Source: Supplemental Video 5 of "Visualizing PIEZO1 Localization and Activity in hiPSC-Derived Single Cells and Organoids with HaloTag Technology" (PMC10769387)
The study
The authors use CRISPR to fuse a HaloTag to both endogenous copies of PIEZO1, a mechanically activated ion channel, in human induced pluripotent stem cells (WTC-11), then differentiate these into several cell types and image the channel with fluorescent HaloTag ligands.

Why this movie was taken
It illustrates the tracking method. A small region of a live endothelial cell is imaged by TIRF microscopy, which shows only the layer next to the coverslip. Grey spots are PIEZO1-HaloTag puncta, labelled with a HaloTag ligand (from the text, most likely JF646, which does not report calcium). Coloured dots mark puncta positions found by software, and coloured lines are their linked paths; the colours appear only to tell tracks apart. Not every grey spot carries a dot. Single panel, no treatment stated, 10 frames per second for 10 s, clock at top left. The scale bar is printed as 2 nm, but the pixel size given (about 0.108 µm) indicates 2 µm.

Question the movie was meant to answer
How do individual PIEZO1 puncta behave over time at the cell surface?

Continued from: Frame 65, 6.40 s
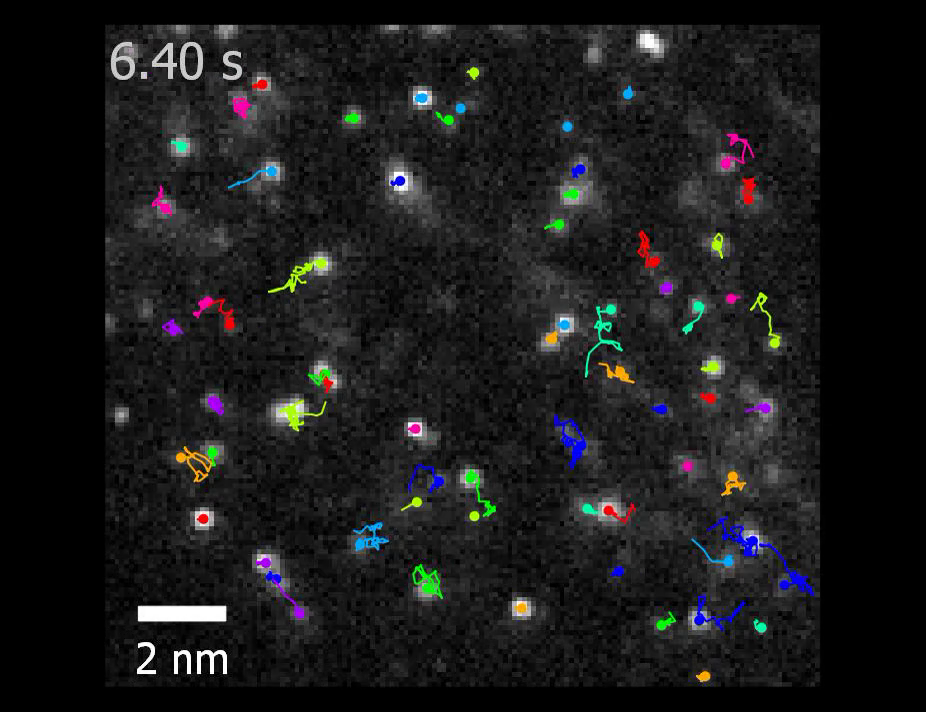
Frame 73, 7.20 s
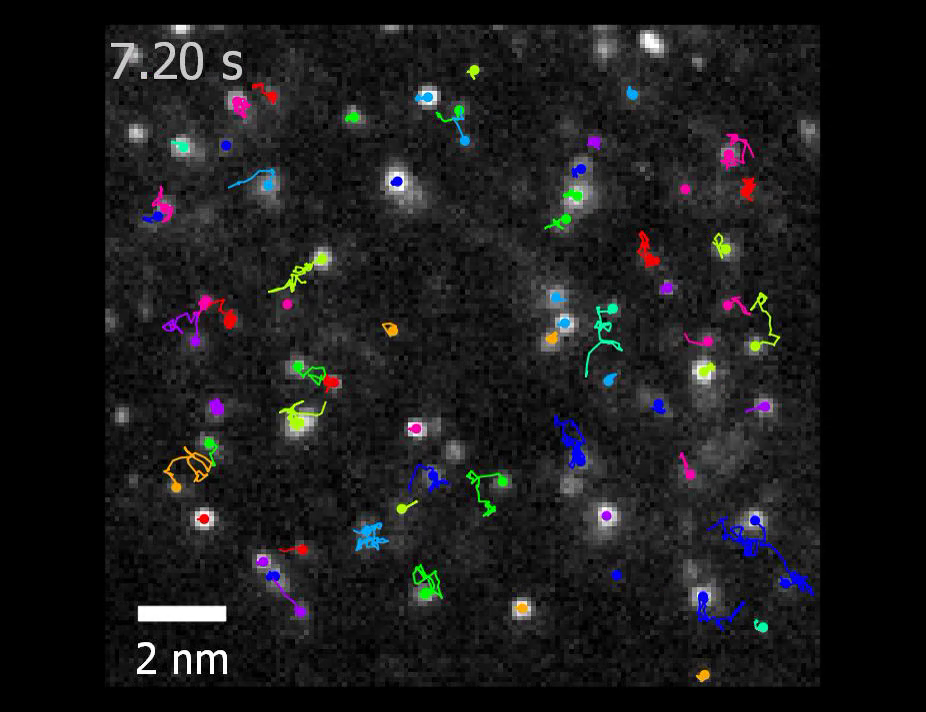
PIEZO1 puncta that look like single particles keep coming apart, so the lasting restraint is mostly at fixed sites rather than between partners. The adjacent pair that resolved at 6.1 s separates to about 0.8 µm, mostly by 6.8 s, which weakens a tether between those two. Another intense punctum holds position until about 6.8 s, then appears to part in two: one portion ends about 0.7 µm from the old site, and an unmarked spot lies about 1.3 µm from it by 7.2 s.

The hazy punctum that became compact near its neighbour blurs and dims through 6.9 s, then an intense, compact spot appears close by under a new track. A separate hazy spot now lies about 1 µm away. Overlapping channels parting, or a vesicle changing depth, fits better than simple slowing.

Elsewhere, one dim punctum travels to a neighbour and leaves again, ending about 0.9 µm away, another encounter without capture. Several compact puncta stay fixed throughout, arguing against whole-cell movement.

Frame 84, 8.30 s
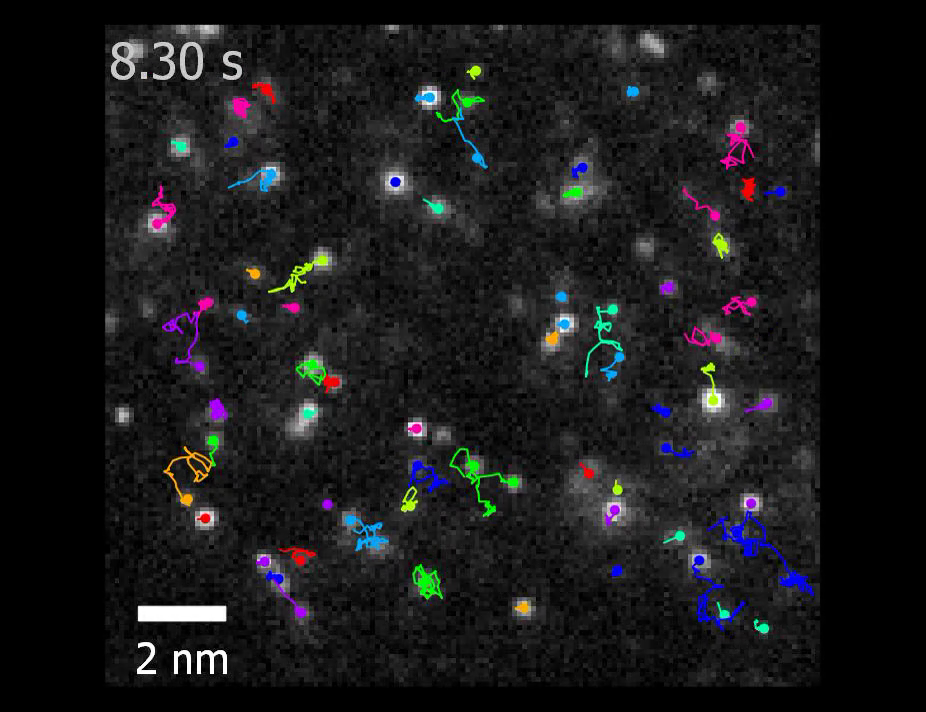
A PIEZO1 punctum held since the start of the recording leaves its site and comes to rest again nearby, so restraint can be both lost and regained. This intense punctum stayed in place until about 7.2 s, then travels about 0.7 µm in small, similarly directed steps, arriving by 7.6–7.8 s. It then stays near its new position through 8.3 s. Its resting place is where a dim, equally steady neighbour had been, within about 0.1 µm, and that neighbour's track ends, probably through overlap. A shared anchor or confining patch could explain both the old pair and the new position, though a chance stop remains possible.

Meanwhile, another intense punctum, in place only since about 7.0 s, loosens. A mobile punctum comes within about 0.9 µm by 7.9 s; by 8.1 s the held one has shifted about 0.3 µm and dimmed amid haze, and two new tracks appear nearby. Grouped channels dispersing, axial movement or partial bleaching could explain this, and the approach need not be causal.

In contrast, one stationary punctum loses about a quarter of its intensity in one frame near 7.4 s without moving, as expected if one of several dyes bleached. An elongated spot resolves into two about 0.4 µm apart; one loses its mark but remains visible, so its track ending is not channel loss.

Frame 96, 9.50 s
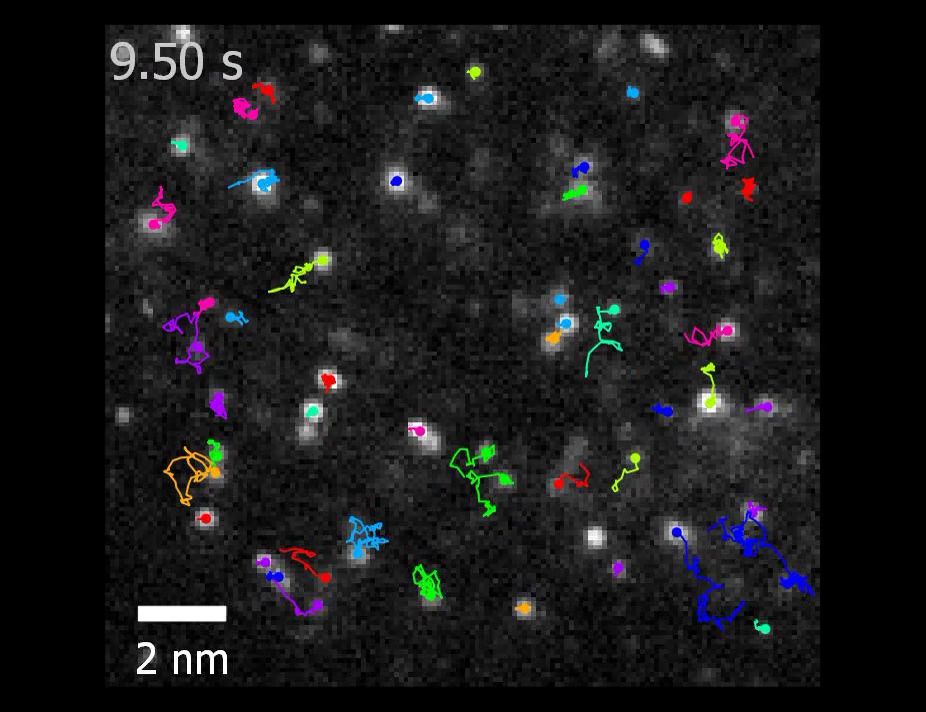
PIEZO1 puncta that shared one hazy area are now dispersing, which supports release of a loosely held group over bleaching alone. The punctum that loosened at 8.1 s, after about a second in one place, stays near its shifted position until about 8.9 s, then moves roughly 0.8 µm by 9.5 s. It is compact and intense again, but unmarked, so its missing mark is not channel loss. Two dimmer neighbours leave in other directions, each ending about 0.7–0.8 µm away. Bulk flow therefore does not fit; loss of a shared anchor or domain is plausible, and a vesicle delivering channels to the membrane cannot be excluded.

By contrast, the punctum that left its long-held site at 7.2 s keeps its new position through 9.5 s, which makes a chance pause less likely and renewed restraint more likely.

Elsewhere puncta gather. A mobile punctum and a dimmer, fixed neighbour about 0.6 µm apart become one intense spot by 9.5 s as one track ends, probably through overlap. Next to another fixed punctum, a dim partner closes in, forming an elongated spot by 9.3 s; again, capture is unproven. Several compact puncta still hold their sites, and one of them dims by about a third near 8.5 s without moving, as partial bleaching would predict.

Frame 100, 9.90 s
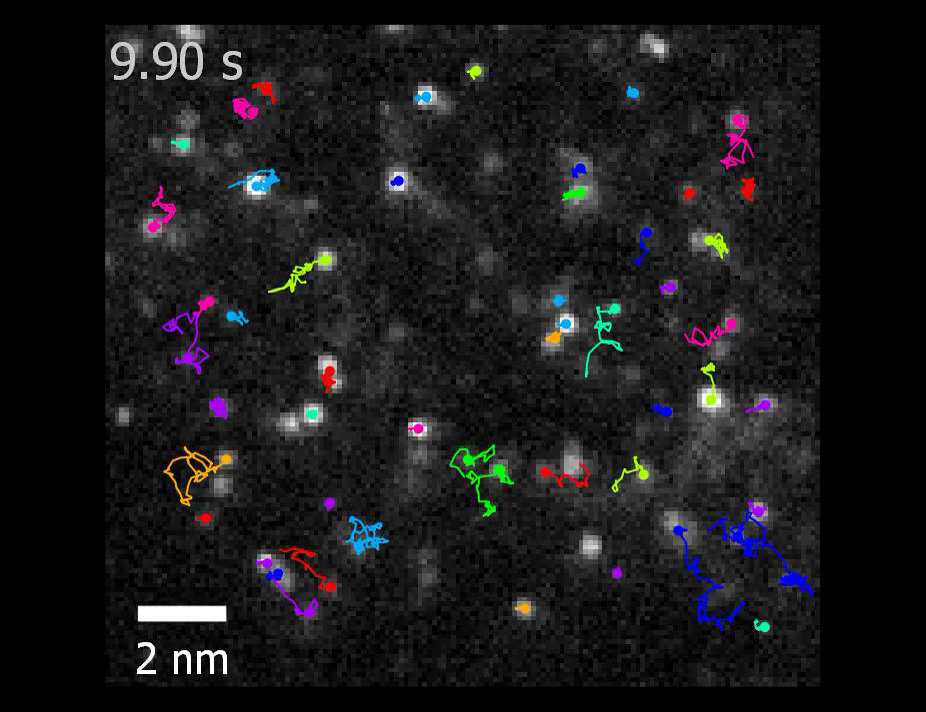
PIEZO1 puncta end the recording as they began, with fixed and mobile particles side by side. The punctum that left the dispersing group now drifts only about 0.2 µm, so its release did not lead to sustained travel. Its new slow phase may be renewed restraint or a chance pause.

Close encounters still look loose. A dim partner overlaps a fixed, intense punctum at 9.6 s and re-emerges on another side, about 0.5 µm away. Another elongated spot resolves into a compact, fixed punctum and a dim neighbour, again arguing against capture.

One stationary punctum, already dimmed by about a third near 8.5 s, loses most of its remaining signal in the last frame without moving. Two drops at one site fit loss of a few dyes in turn, and a single tagged trimer can carry up to three; blinking or axial movement is still possible. An intense, mobile punctum elongates and turns hazy from 9.7 s, and its mark lapses and returns, so parting channels or a depth change fits better than loss.

Several puncta kept their sites throughout, probably anchored, apart from a slow common shift of about 0.2 µm since the start. Whether restraint affects channel opening is not reported here.

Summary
PIEZO1, a mechanically gated calcium-permeable channel, sits in the endothelial cell's basal membrane as separate puncta (66 marked at 0 s). Tension reaches the channel through the bilayer and possibly the cortex, so mobility may affect which forces it meets. By 0.5 s the puncta differ: some are restrained while neighbours move 0.6–0.8 µm. Both kinds persist to 9.9 s.

Some puncta switch. One travels and then arrests near 5.7 s. Another keeps its site until about 7.2 s, moves 0.7 µm by 7.8 s and stays at the new position to the end. A third, held only from about 7.0 s, loosens around 8.1 s and moves about 0.8 µm by 9.5 s. Encounters (1.7–2.4, 3.5–4.2, 4.9–6.4 s) usually end in separation, so many intense spots are temporary overlaps. In the first, a mobile punctum sits on a fixed one for about 0.7 s and leaves; the fixed one goes dark for about 0.2 s, then reappears at the same site.

The fixed puncta also creep together by about 0.2 µm over the movie, too little to explain the long excursions. Anchors are inferred, and channel opening is not reported.

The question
The movie answers this partly. PIEZO1 puncta are clearly heterogeneous: some remain restrained from 0 to 9.9 s, some wander within a few tenths of a micrometre, and some travel far. One tracked punctum ends about 2.2 µm from its 2.5 s position by 9.9 s, if its identity was kept. The frames at 0, 2.5, 4.2, 7.2 and 9.9 s show this contrast; 1.4–2.7 s shows a visit without lasting capture, and 7.2–7.8 s shows release and renewed arrest. Tracking of tdTomato-tagged PIEZO1 in fibroblasts and liver endothelial cells also found mobile and immobile classes, the mobile one subdiffusive [PMC12820997].

Diffusion, confinement and vesicle transport cannot be separated by eye. Missed detections, partner swaps, blinking and bleaching shorten tracks, so the movie gives neither lifetimes nor reliable fractions, and one patch cannot represent the cell.

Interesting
1. *Shared creep.* Widely spaced, restrained puncta shift about 0.15–0.25 µm in the same direction between 0 and 9.9 s, at a nearly steady rate. The shift is clear, but its cause is not: stage drift is simplest, and slow cortical or cell movement is possible. Coverslip-bound beads plus labelled actin would distinguish them.

2. *Fixed pairs, and a move onto a neighbour's site.* At least three neighbouring pairs, about 0.35–0.6 µm apart, largely keep their arrangement throughout, unlike the mobile partners that meet and part. A further pair, about 0.7 µm apart, was steady until 7.2 s, when the brighter member moved onto the dimmer one's position and stayed. A shared adhesion or cortical scaffold might hold both sites; independent anchoring or chance is also possible. I am fairly confident of the stability and the move, not the cause. Test by co-imaging paxillin and actin, comparing spacing with randomized positions, and disrupting actin.

3. *Steps in intensity at fixed sites.* Some restrained puncta dim without moving: one by about a quarter near 7.4 s, another by a third near 8.5 s and again at 9.9 s. A third blinked off at 2.5 s and returned at about three-quarters intensity. Loss of individual dyes from a few tagged subunits would explain this, so some fixed puncta may hold few channels. Confidence is moderate, since depth changes or passing neighbours also alter intensity. Step-counting in fixed cells, or sparse two-colour HaloTag labelling, would test it.

